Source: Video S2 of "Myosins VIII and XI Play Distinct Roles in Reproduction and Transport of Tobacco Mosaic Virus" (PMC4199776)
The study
The authors overexpress tails of individual class VIII or class XI myosins in Nicotiana benthamiana leaves. The tails keep the dimerization and cargo-binding domains but lack the motor head, so they are used as dominant negative inhibitors. The authors then test what each myosin does in virus infection and in the cell's endoplasmic reticulum (ER), with which the viral movement protein associates.

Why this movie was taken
It is one of a set of live movies of the ER under different myosin tails or a control protein (RFP). Here HA-tagged myosin XI-K tails are expressed transiently by agroinfiltration; no virus is mentioned for this movie. Green is the ER marker GFP:HDEL, stably expressed in the transgenic 16c line. Leaf epidermal cells are imaged by confocal microscopy. Single panel, 20 frames, printed clock 0.00 to 28.43 s (about 1.5 s per frame), scale bar 5 µm. The time after infiltration is not stated for the movie (1 or 2 days in the related figure).

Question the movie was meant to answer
What do the structure and movement of the ER look like over about half a minute in a cell expressing myosin XI-K tails?

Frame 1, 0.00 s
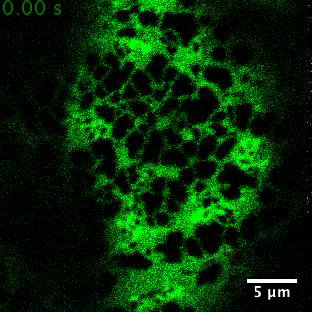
The cortical endoplasmic reticulum of a leaf epidermal cell lies here in the thin cytoplasm between plasma membrane and vacuole. It is one continuous membrane system of tubules joined at three-way junctions and flatter cisternae. GFP:HDEL is retained in its lumen, so the signal reports where ER lumen lies, not the membrane itself or the motors. In plant cells generally, class XI myosins, XI-K prominent among them, walk along actin and drive much of the ER's streaming and remodelling, while contact sites with the plasma membrane hold parts of it in place. The headless XI-K tails can still dimerize and bind cargo but cannot pull, so they should compete with the native motor. The test is what form and mobility the ER keeps.

At this moment the ER is connected and still makes tubules, which enclose closed meshes up to about 3 µm across in the middle of the cortex. Much of its lumen, however, lies in broad, sheet-like patches, some pierced by holes of half a micrometre or so; these may be perforated cisternae or tightly packed tubules that the optics cannot separate. The network fades at its flanks, probably where the curved cortex leaves the focal plane. A single frame cannot show whether the sheets result from the tails, nor how fast anything moves.

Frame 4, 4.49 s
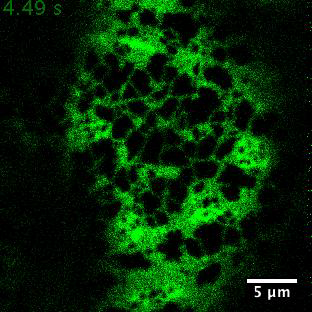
The ER is holding its overall layout while remodelling only locally. Nearly every large mesh in the middle of the cortex can be recognised 4.5 s later, displaced by no more than a fraction of a micrometre, and the broad sheet-like patches stay where they were. No tubule or sheet is carried across the cortex. Streaming ER in uninhibited plant cells can move at up to about 1.35 µm/s (PMC7094074), or several micrometres in this time, and in the study's RFP-control movie the network is substantially rearranged within 5 s. The stillness therefore fits a loss of myosin XI-K pulling, although contact sites with the plasma membrane could also hold this region in place and each movie shows only one cell.

The membrane is not frozen, though. In the sheet near the upper end, the lumen-rich area draws out into a streak, and a nearby elongated opening begins to fill at its outer end, leaving a main hole with a smaller one beside it. Residual motors, actin movement or thermal fluctuation could cause this; GFP:HDEL cannot distinguish them.

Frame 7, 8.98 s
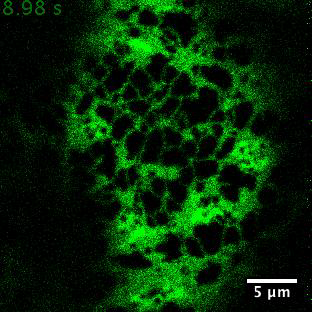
The ER keeps its framework while its sheets and fine tubules shift locally. Over another 4.5 s, the central meshes keep their neighbours and junctions, and the short bar-shaped cisterna among them stays put. Nine seconds without directed transport makes a momentary pause in streaming less likely. Weakened XI-K pulling would explain this, but anchoring to the plasma membrane still would too.

The lumen-rich streak in the sheet near the upper end has shortened back to a compact patch, so its extension was not the start of sustained transport. The opening beside it has not recovered, however: its outer end has filled and it is down to about 1 µm², so this sheet is probably spreading inward at its rim. At the lower end the reverse happens, and one pore in the sheet enlarges and merges with its neighbour, probably as the membrane between them withdrew. On one flank of the upper cortex a sheet edge pulls back slightly and the mesh beside it becomes larger and clearer. Membrane tension and fluctuation between fairly fixed points could drive such submicrometre changes, perhaps with residual motor activity; slight focus drift could contribute to the finest.

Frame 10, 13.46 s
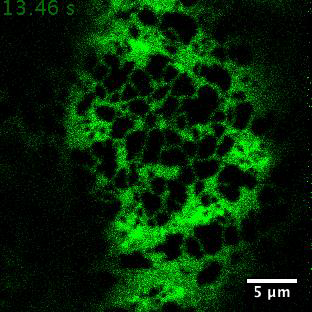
The ER still holds its framework at 13.5 s. The central meshes keep their neighbours, the bar-shaped cisterna stays among them, and the sheets remain at the same sites, so this patch has gone nearly half the movie without net transport. That persistence fits tubules and junctions held at fixed points with little myosin pulling. It still cannot exclude a naturally quiet, well-anchored region.

Remodelling continues mainly within and beside the sheets. Below the bar-shaped cisterna, the lumen-rich part of one sheet lengthens by about 2 µm within 1.5 s, shortens again in the next frame and then extends once more, so lumen or membrane is probably sloshing locally rather than travelling. Just above the perforated sheet on one flank, a junction becomes about twice as lumen-rich between 10.47 and 11.97 s and is still so at 13.46 s, probably because membrane and lumen collect there. The larger pores of the flank sheets persist at their sites, and the pore that enlarged at the lower end stays open. Near the upper end, the opening in the sheet has narrowed further, to about 0.75 µm².

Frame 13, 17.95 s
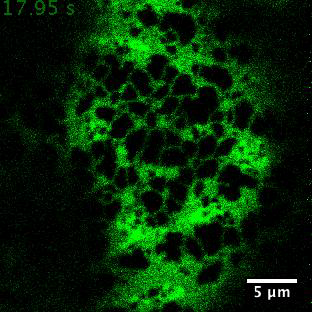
The ER is still remodelling inside a nearly stationary framework, and the sheet near its upper end is now spreading. A gap about 1 µm wide at this sheet's far edge, open since the start, fills between 13.46 and 14.96 s and stays filled at 17.95 s. A larger opening beside it is shrinking too. Sheet membrane probably spread into the gap, or tubules packed it too tightly to resolve; a local tilt of the cortex could mimic this, but meshes directly alongside stay open and sharp, which makes it less likely. Cisternae of this kind can thus expand without any large-scale transport, perhaps because membrane that motors do not draw out into tubules stays in sheets.

Elsewhere the changes are small. Near the lower end a sheet edge withdraws by about 0.3 µm into an arch above the neighbouring mesh. The fine strand that crosses the elongated mesh below the bar-shaped cisterna, thin but traceable since the start, is still in place, so this link is a persistent tubule. The larger pores of the flank sheets also stay where they were, sharper in some frames than others.

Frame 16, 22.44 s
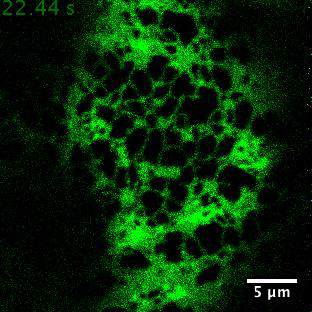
The ER is still reshaping individual meshes while the framework around them stays put at 22.4 s. The clearest change is a new strand across an elongated mesh, about 3 µm long, on the flank of the upper cortex. It is faint at 19.45 s, plain by 20.95 s and still there at 22.44 s, after shifting about 0.3 µm toward the mesh's inner end. It leaves a rounder main mesh with two small openings beside it. A tubule probably grew or slid across between anchored sides, and its sideways shift argues for sliding once it was there; one rising into focus would look similar at first. If it is a true bridge, the ER can still make connections without streaming.

The sheet near the upper end keeps spreading: its remaining opening shrinks from about 0.8 to 0.3 µm², and the rim beside it becomes lumen-rich from 20.95 s. The strand below the bar-shaped cisterna still separates its two openings, and the larger pores in the flank sheets remain at their sites. Persistent pores and a closing opening in different sheets argue against a uniform focus shift and for local remodelling. Residual motors or membrane tension could supply the force; XI-K's share is not measured here.

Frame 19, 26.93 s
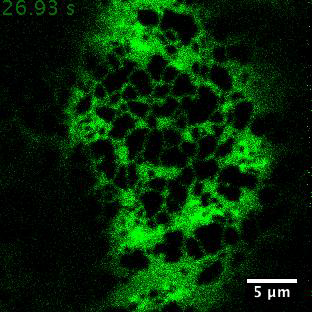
The ER is still spreading one sheet and keeping a new connection inside a framework that has gone nearly 27 s without net transport. In the sheet near the upper end, the opening that has been shrinking throughout closes by 25.43 s, and its former rim is now among the lumen-rich parts of the sheet. A second opening toward the far edge fills as well. This patch has thus turned from a perforated sheet into a more continuous one, probably by membrane spreading in from the rims, though unresolved packed tubules would look the same.

The new strand across the upper flank mesh is still in place at 26.93 s, 6 s after it became plain, which favours a stable tubule over a brief focus change. The older strand below the bar-shaped cisterna is faint at 25-27 s but not clearly lost.

Other changes come and go. At 23.94 s a lumen-rich streak runs from one flank sheet along an adjoining tubule for a single frame, and the same sheet's edge then bulges into the large mesh below. ER fluidity and tension between anchored points could produce this, with residual motors possibly helping. The stillness fits XI-K inhibition: the study's RFP-control cell reorganises most of its network over a similar time.

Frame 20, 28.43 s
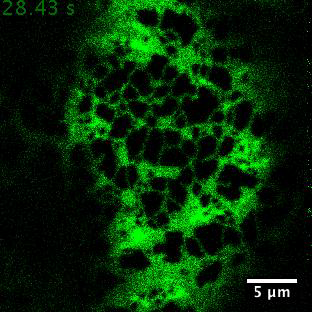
The ER ends the movie with its framework in place: central meshes keep their neighbours after 28.4 s and the main sheets keep their sites, with no streaming across this patch. Lumen can still shift locally. At the edge of one upper sheet, the narrow strip of ER between two meshes becomes lumen-rich at its near end within the last 1.5 s. Its farther part was already so, and the sheet beside it loses little, so local swelling or exchange along the strip fits better than a parcel moving out of the sheet. The same strip was lumen-rich in the first seconds, which makes this a recurrent fluctuation.

The strand below the bar-shaped cisterna is clear again, and the newer strand across the upper flank mesh is still there. In the sheet near the upper end, the opening stays closed but for a tiny pore.

Overall, this ER is sheet-rich and anchored but pliable, as weakened XI-K pulling would predict. The study's RFP-control cell, by contrast, shows mostly tubules, strands of streaming ER and a network largely rearranged within half a minute. In tobacco leaves, XI-K tails likewise increase persistent tubules and cisternae (PMC4033215). One cell per movie still leaves cell-to-cell variation open.

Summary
The cortical ER of this leaf epidermal cell is a continuous system of tubules and cisternae, with its lumen reported by GFP:HDEL. In plant cells generally, myosin XI-K and related motors pull ER along actin, while plasma-membrane contact sites hold parts of it in place. Headless XI-K tails should compete with the native motor.

From 0 to 28.43 s, the ER kept its framework: central meshes kept their neighbours, and the broad sheets stayed at their sites. Remodelling was local. The sheet near the upper end spread: an opening of about 1.5 µm² shrank from 4.49 s on and closed by 25.43 s, and gaps at its far edge filled, one of them between 13.46 and 14.96 s. A strand crossed an upper flank mesh from 19.45 s, slid about half a micrometre and stayed. A fine strand below the bar-shaped cisterna persisted throughout. Lumen-rich streaks lengthened and shortened within seconds. Membrane tension, fluctuation and residual motors could all contribute.

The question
In this XI-K-tail cell, the ER is a connected mixture of tubular meshes and broad, perforated-looking sheets, and it moves mainly by local, mostly submicrometre reshaping without streaming. The movie answers the descriptive question clearly for one cortical patch: 0.00, 8.98, 17.95 and 28.43 s show the persistent framework, and 4.49, 14.96, 20.95 and 25.43 s show the local remodelling.

The study's other movies make a tail effect more likely. After nearly 30 s the ER pattern here still correlates at about 0.8 with its start, against about 0.2 in the RFP-control cell and in a cell with XI-F tails, where strands of ER stream and meshes are replaced. A cell with XI-2 tails is as still as this one and also rich in perforated sheets. In tobacco leaves, XI-K tails likewise increase persistent tubules and cisternae (PMC4033215). With one cell per movie, more cells and a check of HA-tail expression in each are still needed. Nothing here addresses virus.

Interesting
1. The brightest parts of several sheets, and the larger pores within the flank sheets, stay at the same sites for 28 s. The sheets may be anchored to the plasma membrane, or may be thicker ER beneath the cortex. Persistence is clear; anchoring is a guess. Imaging contact-site markers such as VAP27 or SYT1 with z-stacks would test it.

2. One sheet fills its openings steadily over half a minute while the network around it stays put. It may gain membrane that motors no longer draw out into tubules, or tubules may pack too densely to resolve. I am confident that the openings fill, since adjoining meshes stay open; the cause is a guess, and a local tilt of the cortex is not excluded. Super-resolution imaging with a membrane marker, with and without latrunculin, would separate these.

3. A new strand still forms across a mesh and then slides sideways without network streaming. Residual motors, microtubules or membrane tension could drive it. I am moderately sure it is a real tubule, since it lasts 9 s. Repeating the imaging with an actin or microtubule marker, and after disrupting each, would distinguish them.

